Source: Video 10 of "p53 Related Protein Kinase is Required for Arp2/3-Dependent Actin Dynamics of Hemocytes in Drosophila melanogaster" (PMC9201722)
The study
The authors lower p53-related protein kinase (Prpk) by RNAi (Prpk-IR) in Drosophila hemocytes, the fly's motile immune cells, and examine cell shape, actin and migration. They also alter other proteins, including the small GTPase Rab35.

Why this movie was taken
It belongs to the in vivo pupal experiments (15-20 h after puparium formation, cells moving at random). Three panels, left to right: Rab35WT (wild-type Rab35-YFP overexpressed); Rab35WT+Prpk-IR 01; Rab35WT+Prpk-IR 02 (two examples). Greyscale; bright cells are hemocytes expressing EGFP under Hml-Gal4 and Rab35-YFP; which signal dominates is not stated. The printed clock runs from 0.00 to 62.72 min, about 1.28 min per frame over 50 frames; the general methods instead give 2 min intervals for 30 min, as projections of 15 slices 1 µm apart. No scale bar is visible.

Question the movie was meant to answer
What shapes and membrane protrusions do these pupal hemocytes have, how do they change over time, and do the two genotypes differ?

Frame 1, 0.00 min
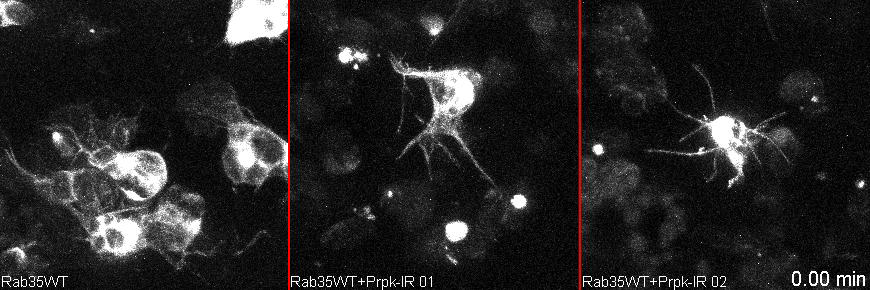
These are pupal hemocytes, the fly's macrophages, which at this stage crawl among tissues being remodelled and engulf dying cells. They move by actin-driven protrusion: branched actin spreads broad lamellae, and bundled actin supports thin spikes. Rab35 sits on the plasma membrane and endosomes. In other work it recycles membrane to the surface, helps position Rac and Cdc42, and recruits the actin bundler fascin, so extra Rab35 could promote protrusions. The experiment asks whether hemocytes with excess Rab35 still build and remodel these protrusions when Prpk is lowered.

At the start, the Rab35WT hemocytes lie crowded together, with faint fringed sheets and a few long processes. Their signal outlines several round dark compartments, probably phagosomes or large vacuoles, though some may be nuclei, and the overlap in projection makes cell borders uncertain. The two Prpk-IR hemocytes are isolated and far from round. One extends several tapering, partly branched arms from its body; the other has a compact body with thin, fairly straight spikes radiating in most directions, and little visible lamella. Lowering Prpk has therefore not abolished protrusions here. Whether spikes replace sheets because of Prpk loss, or because these cells lack neighbours, cannot be judged from one time point, nor can their stability.

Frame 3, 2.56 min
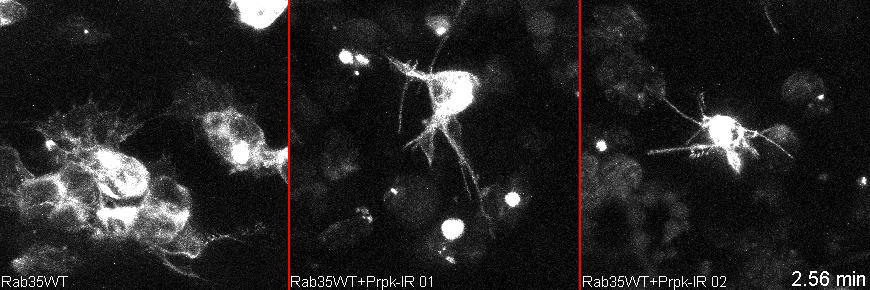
The Rab35WT hemocytes remodel their whole bodies within 2.5 minutes, whereas the Prpk-IR cells mainly rework their processes around nearly stationary bodies. In the crowded group, the fringed lamella persists but changes outline, and another thin sheet spreads from the opposite side. The neighbouring hemocyte's body moves into the area its faint sheet occupied, as expected if a lamella leads and contraction brings the body after it. Several dark compartments change shape or disappear, which fits deformable vacuoles or phagosomes better than nuclei, although movement in depth could contribute.

The Prpk-IR cells are not frozen. The first loses short spikes between its lower arms, while its longest arm reaches farther and splits into two strands. The second progressively withdraws its upper spike and shortens others, but keeps its longest one. Actin bundles are therefore probably still being assembled and dismantled, with some stabilised, perhaps by adhesion. So far this protrusive activity produces little displacement, but the interval is short.

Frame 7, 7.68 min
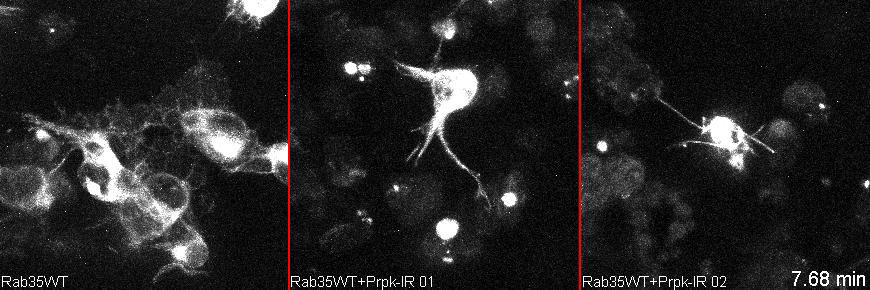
The crowded Rab35WT hemocytes partly disperse, as gaps open between bodies that had overlapped. The brightest cell thins into a strap around several round compartments and keeps a long process pointing away from the group. Below, a rounded body occupies the area of the earlier thin sheet within one frame, again consistent with a body following its lamella, although it could have slid from beneath its neighbours. A lacy, perforated sheet now spans the space toward the neighbouring hemocyte. Dispersal may reflect contact repulsion, known in embryonic hemocytes, but this movie cannot test that. One large compartment stays smoothly round for about four minutes, so my preference for vacuoles over nuclei does not extend to it.

The Prpk-IR bodies barely move and their processes become fewer. The first cell loses a side strand, and its doubled lower arm becomes a single, fork-tipped one. The second shortens its longest spike, previously retained, while one reaching toward neighbouring tissue persists, probably through adhesion. Withdrawal thus outweighs new growth here, without broad lamellae.

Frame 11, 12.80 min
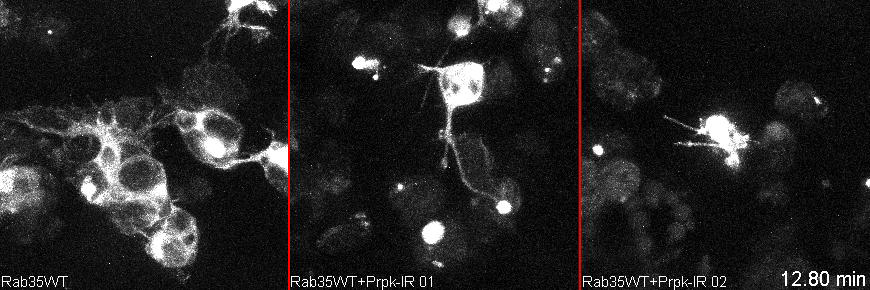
The brightest Rab35WT hemocyte switches from a narrow strap to a spread form. Over about four minutes its upper end opens into a fringed sheet ribbed by fine spikes, probably branched actin stiffened by bundles. A bright wedge lies inside one of its round compartments, against the wall, and turns angular while the compartment keeps its outline; it could be engulfed material or cytoplasm bulging across. Its neighbour draws clear, leaving a gap crossed by a thin strand, while the lowest cell rounds up around several compartments in the last minute or two. One large compartment stays round throughout, so a nucleus remains possible.

In the first Prpk-IR cell, the shorter lower arm withdraws and the long one thins and bows until its tip meets a bright round body. That could be contact with a corpse or debris, but no engulfment is visible. A faint oval veil appears along this arm: if it is a thin lamella, my "without broad lamellae" was too strong, though a neighbour entering the imaged depth is possible. The second cell loses its spikes on one side, and its tissue-reaching spike shortens away from the tissue, so any adhesion there was temporary. Both bodies still barely travel.

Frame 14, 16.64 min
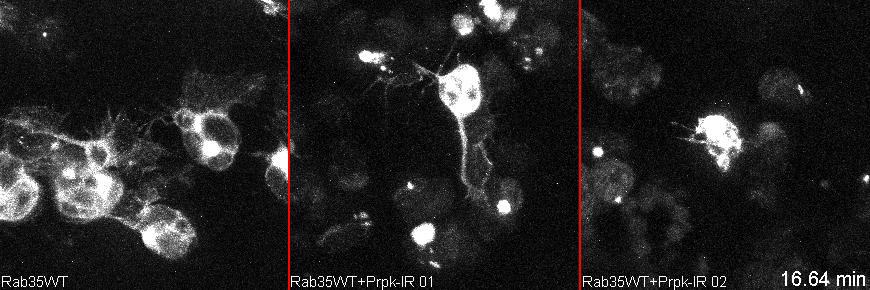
The Rab35WT hemocytes keep separating. The central body contracts from a spread form into a compact round one and shifts away from the lowest cell, which stays joined to it by a thin strand, probably a retraction fibre or lingering contact. Its large dark compartment blurs and is gone within about 2.5 minutes, which weakens the nucleus idea, though the cell may have turned in depth. The neighbour's process to the cell beyond thins and disappears while a fringed lamella spreads on another side, so protrusion and detachment run together.

The first Prpk-IR cell pulls its long arm's tip off the bright body, so that contact was temporary, and the arm thickens as it shortens. The veil's edge now runs into the arm's tip, favouring a thin lamella. A faint, spiky fan also grows beside the upper body: this cell can still make new sheet-like protrusions, contrary to my earlier impression. The second cell only shortens its remaining spikes. Neither body travels appreciably.

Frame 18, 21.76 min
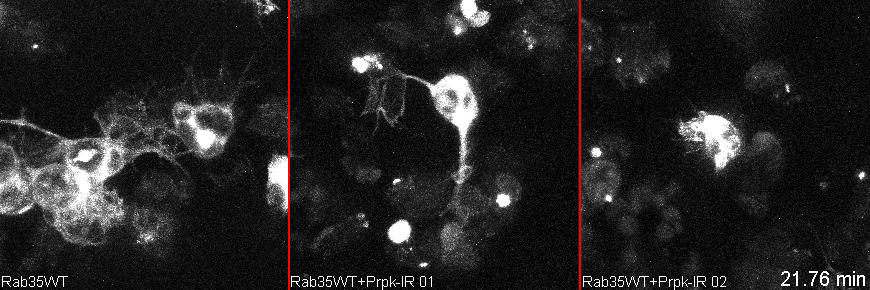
The Rab35WT hemocytes re-engage rather than continue dispersing. The upper central cell spreads a ribbed, perforated lamella that reaches the neighbour it had drawn away from, while that neighbour raises long spikes on its far side. The lowest body shrinks to a thin-rimmed ring and nearly vanishes within about four minutes, as a new sheet spreads below the central body. The strand joining them first thickened, so my retraction-fibre reading now looks doubtful: it may have been a cytoplasmic bridge, with the lowest body a lobe drained back into the same cell. Movement out of the imaged depth remains possible. A bright angular mass becomes enclosed in a dark compartment of the upper cell within about 2.5 minutes. It resembles the wedge seen near here at 7.68-12.80 min, but at 19.20 min it is joined to a bright band below, so it may be engulfed material carried over or cytoplasm folding into or across the compartment.

The first Prpk-IR cell expands its fan into a webbed, perforated sheet within about three minutes, then the sheet narrows and frays. Its lower veil collapses towards the arm, which shortens. This cell makes lamella but does not hold it or move far with it. The second cell briefly regrows fine spikes, then shortens them to a stubby fringe.

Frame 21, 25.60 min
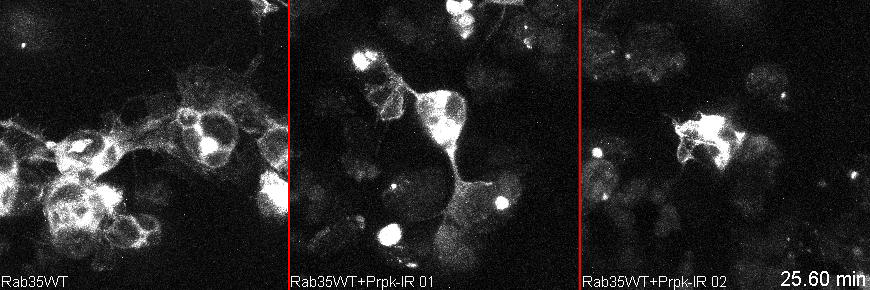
The first Prpk-IR cell now starts to translocate. Its lower arm opens within about 2.5 minutes into a veil with a bright, concave edge reaching toward a bright round body, while the arm narrows and the cell body shifts toward it by roughly half its width. This probably reflects new adhesion at the spread tip, with contraction pulling the body. My view that this cell cannot move with its lamella was therefore too strong. Its upper fan meanwhile loses its spikes and rounds into looped folds, and a large dark compartment becomes distinct in the body. The second cell replaces its bristly fringe with a small, bright-rimmed sheet around dark gaps, so it too can form more than spikes.

The Rab35WT central cells replace their lower lamella with compartment-filled lobes, then a bright rounded mass joined by a narrow neck, consistent with cytoplasm shifting between lobes, though separate cells remain possible. The neighbour's long spikes give way to a faint sheet. The angular mass persists in its compartment, favouring engulfed material.

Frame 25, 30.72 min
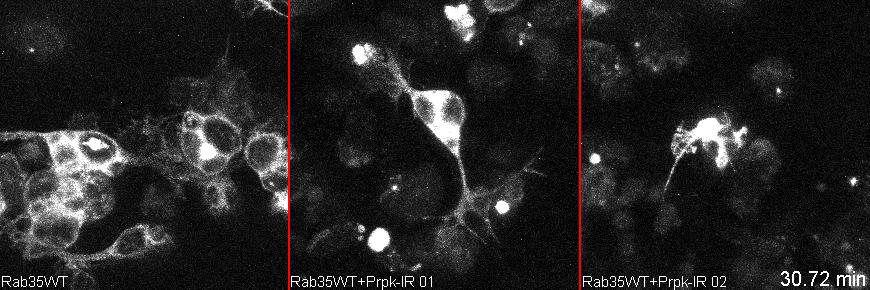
Both Prpk-IR hemocytes turn sheets into spikes, probably because branched-actin veils withdraw around bundles that persist or lengthen. In the first, the lower veil sprouts long, divergent spikes within about 2.5 minutes, one passing beyond the bright round body, then shrinks back to leave a branched tip. Its upper looped fold is drawn in over about four minutes. The body does not move further, so "starts to translocate" was premature: the earlier shift was not sustained. The second cell's small sheet crumples while a long spike grows steadily from its edge, showing that this cell can still build long bundles.

The Rab35WT central mass rounds into a bright ball, then spreads into dimmer, compartment-filled lobes pressed against the upper cell, perhaps as cytoplasm redistributes. Its lowest lobe is drawn into a long process carrying a compartment. The neighbour extends new long spikes from its sheet. The angular mass briefly appears against its compartment's wall, then central again, so overlying cytoplasm remains as plausible as engulfed material.

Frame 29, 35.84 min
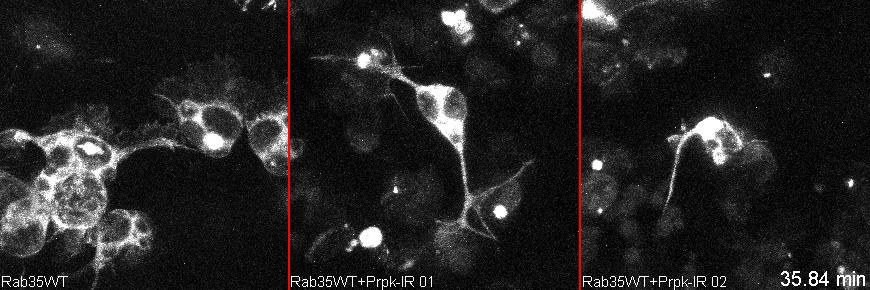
The hemocytes of both genotypes now consolidate diffuse protrusions into fewer, stouter arms. The upper Rab35WT cell gathers the faint lacy sheet facing its neighbour into a thick arm within about 2.5 minutes, then tapers it to a thin tip reaching that neighbour, while the neighbour's lower sheet withdraws to thin strands and disappears. Actomyosin contraction along a membrane bridge probably does this. The lowest compartment-filled body rounds up clear of the central mass before nestling back against it; calling it a "lobe" now looks doubtful, and a separate hemocyte is likelier. The angular mass stays centred in its compartment throughout, again favouring engulfed material.

The first Prpk-IR cell reduces the veil on its upper arm and, over the last 2.5 minutes, sends straight spikes past the bright body there; its lower tip simplifies into divergent branches. The second loses most of its bristles while its single spike lengthens and thickens into a tapering arm. Bundle growth and stabilisation therefore remain possible with Prpk lowered, but neither body travels appreciably.

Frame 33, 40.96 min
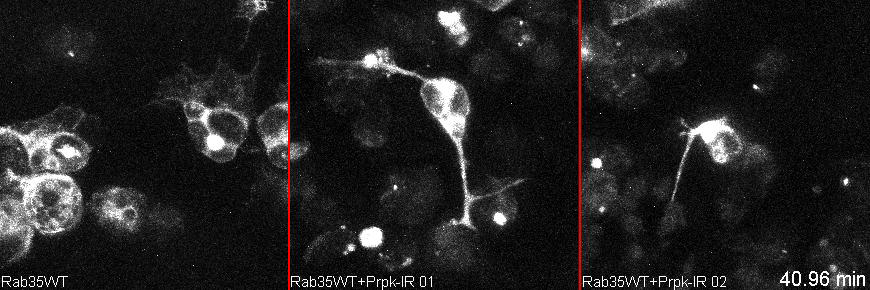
The crowded Rab35WT hemocytes break contact and draw apart. The upper cell pulls in its arm, which thickens slightly, detaches from the neighbour and collapses to a frayed stub then nothing within about four minutes, as expected if adhesion at the tip fails under actomyosin tension. Its body then shifts away, while the neighbour spreads a ribbed, pointed lamella on its far side. This order resembles contact repulsion, though recoil alone could explain it. The lowest body loses its process, reshuffles its compartments and ends across a clear gap, supporting a separate hemocyte; its final dimming suggests it is leaving the imaged depth. The angular mass stays inside its compartment, as engulfed material should.

The first Prpk-IR cell prunes its lower branches to one main side branch. Around the upper bright body its short side spikes withdraw, but the long spike past that body persists and becomes feathery, so this arm keeps its full reach. The second cell keeps its single arm at roughly constant length while short bristles come and go. These arms thus outlast the Rab35WT arm here, probably through stable bundles or adhesion, but still without sustained travel.

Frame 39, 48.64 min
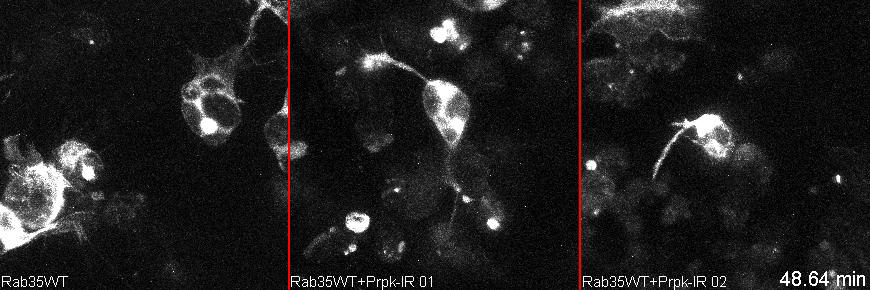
The Rab35WT hemocytes swap contacts: the departing neighbour now joins a different hemocyte. Its lamella narrows toward a strand from that cell, which thickens over about four minutes into a continuous process, and its body shifts that way, probably pulled by contraction across the new adhesion. In the cluster, the cell carrying the angular mass gives up its broad sheet and contracts; the mass stays with its shrinking compartment, though now at its edge, still favouring engulfed material. The lowest body flattens into two compartments around a bright seam, then fades, probably by leaving the imaged depth, and the central cell sends a spiky veil into the vacated space.

The first Prpk-IR cell dismantles its lower arm: it beads, a faint veil spreads and withdraws beside it, and only a dim thread remains. The upper arm abruptly loses its end. Calling these arms longer-lasting was therefore too general. Only the second cell keeps its arm, whose strands split, rejoin and bow into a thicker curve, consistent with bundles zippering together. Neither body travels appreciably.

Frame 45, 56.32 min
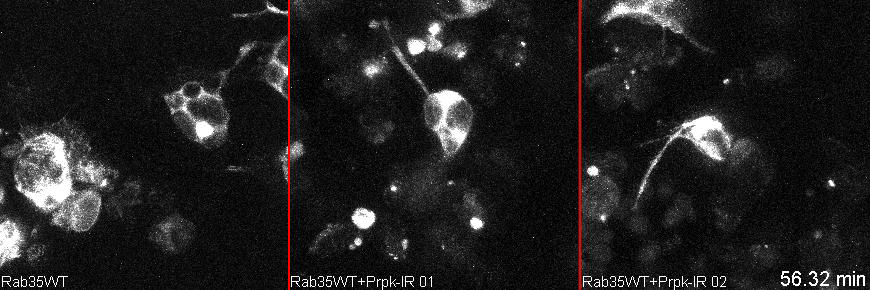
The Rab35WT hemocytes exchange contacts again, whereas both Prpk-IR cells lengthen one arm around nearly stationary bodies. The departing neighbour's process narrows, bows and forks, one branch still on its partner and the other reaching toward a different hemocyte beyond; the first branch then beads and breaks over the last 2.5 minutes or so. Meanwhile the body slips back from the partner by about 7 µm, roughly undoing the earlier pull, so that pull was not sustained. A faint veil spreads on its far side, and the body then steps toward it. In the cluster, another hemocyte draws its strap into a forked thread that leaves a bright tip, then rounds up; tension and failed adhesion probably do both. The central cell moves toward a faint fan that spreads ahead of it, but neighbouring bodies shift the same way in these last frames, so movement of the whole tissue may carry part of this step. A dim, compartmented body reappears beside the central cell, probably returning from another depth. The angular mass shrinks, through digestion or defocus.

The first Prpk-IR cell loses its lower thread, while its upper arm leaves a bright body behind, swings away and extends straight past it. The second's arm lengthens, transiently swells at its tip, and fine spikes splay beside it. Lowering Prpk therefore still permits late, persistent arm growth.

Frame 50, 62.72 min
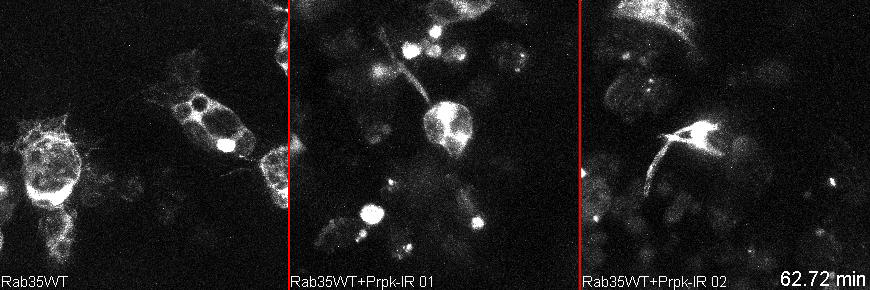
The Rab35WT hemocytes exchange contacts once more. A newcomer sends thin spikes ahead, and its body enters about four minutes after they are first clear, touching the neighbour. That neighbour's process, which has now become continuous with a second hemocyte at the other branch rather than with its original partner, thins, lets go and is gone within about 1.3 minutes, while a faint fan spreads away from the newcomer. This resembles contact repulsion, but the process was already thinning. The central cell raises a spiky lamella opposite a bright rear crescent, probably cytoplasm squeezed aside by its large compartment. The lowest body separates, then narrows into a chain reaching back toward it.

The first Prpk-IR cell holds its arm, which dims toward the tip, and rounds up its tapered rear. The second shortens and thickens its arm, while its rounded body becomes a concave, forked wedge, through contraction or movement in depth. Neither travels appreciably. Across the movie, the Prpk-IR cells kept remodelling protrusions but exchanged fewer contacts. They did not clearly travel less: the departing Rab35WT neighbour only moved back and forth by 5-8 µm in this second half, ending close to where it was at 40.96 min, and the first Prpk-IR cell also shifted by most of a body width overall. Two isolated cells beside a crowd cannot assign any difference to Prpk.

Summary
Hemocytes reshape by building and withdrawing actin-supported sheets and spikes, while adhesion and contraction decide whether the body follows. The Rab35WT hemocytes start crowded (0 min), send bodies into areas their sheets had occupied (2.56-7.68 min), and separate by 12.80-16.64 min. They reconnect through lacy lamellae (21.76-25.60 min), gather these into an arm (35.84 min), then detach and draw apart (40.96 min). New contacts form and break until 62.72 min; the departing neighbour passes its process from one hemocyte to another but only shuttles 5-8 µm back and forth.

The first Prpk-IR cell replaces its many arms with one long arm (12.80 min), spreads temporary sheets (21.76-25.60 min) as its body makes its one clear shift, turns the sheets into spikes and branched arms (30.72-40.96 min), and finishes rounded with a single arm. The second loses most radiating spikes by 12.80 min, briefly makes a small sheet (25.60 min), then grows and keeps one stout arm. Neither body shows sustained travel. Bundled actin probably supports these arms, but actin itself is not labelled.

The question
The movie answers the shape question well and the genotype question only partly. Rab35WT hemocytes carry broad, fringed or perforated lamellae (12.80, 25.60, 40.96 min), with strands joining neighbours. Prpk-IR cells have compact bodies with spikes (0 min) or a few long arms (40.96, 62.72 min), and their sheets are smaller or shorter-lived (25.60 min). All change within minutes, so lowering Prpk, to whatever extent, abolishes neither sheets nor spikes. Contact exchange looks reduced, but crowding differs and there are only two Prpk-IR cells; travel is not clearly different. This movie alone cannot show whether Rab35 rescues a Prpk defect. The study's wider-field movies help a little: after about ten minutes only 15% of the bright cell area still overlaps in a Rab35WT field and 20% in a Rab35WT+Prpk-IR field, against 61% in a field with Prpk-IR alone and 42% in the control. This fits restored activity, but there is one animal of each, acquisition differed, and overlap mixes travel with shape change and movement in depth.

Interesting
First, Rab35WT hemocytes hold many large, changing compartments. One contains a bright wedge by 7.68-12.80 min, and an angular mass, perhaps the same one, is enclosed nearby from about 20.5 to beyond 40.96 min. The compartments are probably vacuoles or phagosomes, since pupal hemocytes become vacuolated as they clear larval tissue (PMC3863427), and the mass may be a digesting meal. Because only hemocytes carry the label, a bright meal would have to be hemocyte debris or autofluorescent; folded cytoplasm is the alternative, so my confidence is only moderate. Excess Rab35 is not needed for such compartments: control pupal hemocytes in the companion movie have them too. Whether it enlarges them needs measuring, with nuclear, lysosomal and corpse markers.

Second, sheets repeatedly give way to spikes or arms (30.72 and 35.84 min). Veils may withdraw around surviving bundles, leaving arms ready-made. The order is clear, the mechanism a guess. Imaging fascin with an Arp2/3 reporter, then depleting each, would test it.

Third, Rab35WT cells lose strands and draw apart (40.96, 56.32 min), sometimes with a sheet forming on the far side. This could be contact repulsion, elastic recoil, movement of the tissue or chance; my confidence is low. In embryonic hemocytes, tension built up across the contact is released in a recoil lasting about 20 s (PMC4398973), too brief for frames 1.28 min apart. Faster imaging, cutting strands by laser, and comparing isolated with colliding cells of both genotypes would separate these.

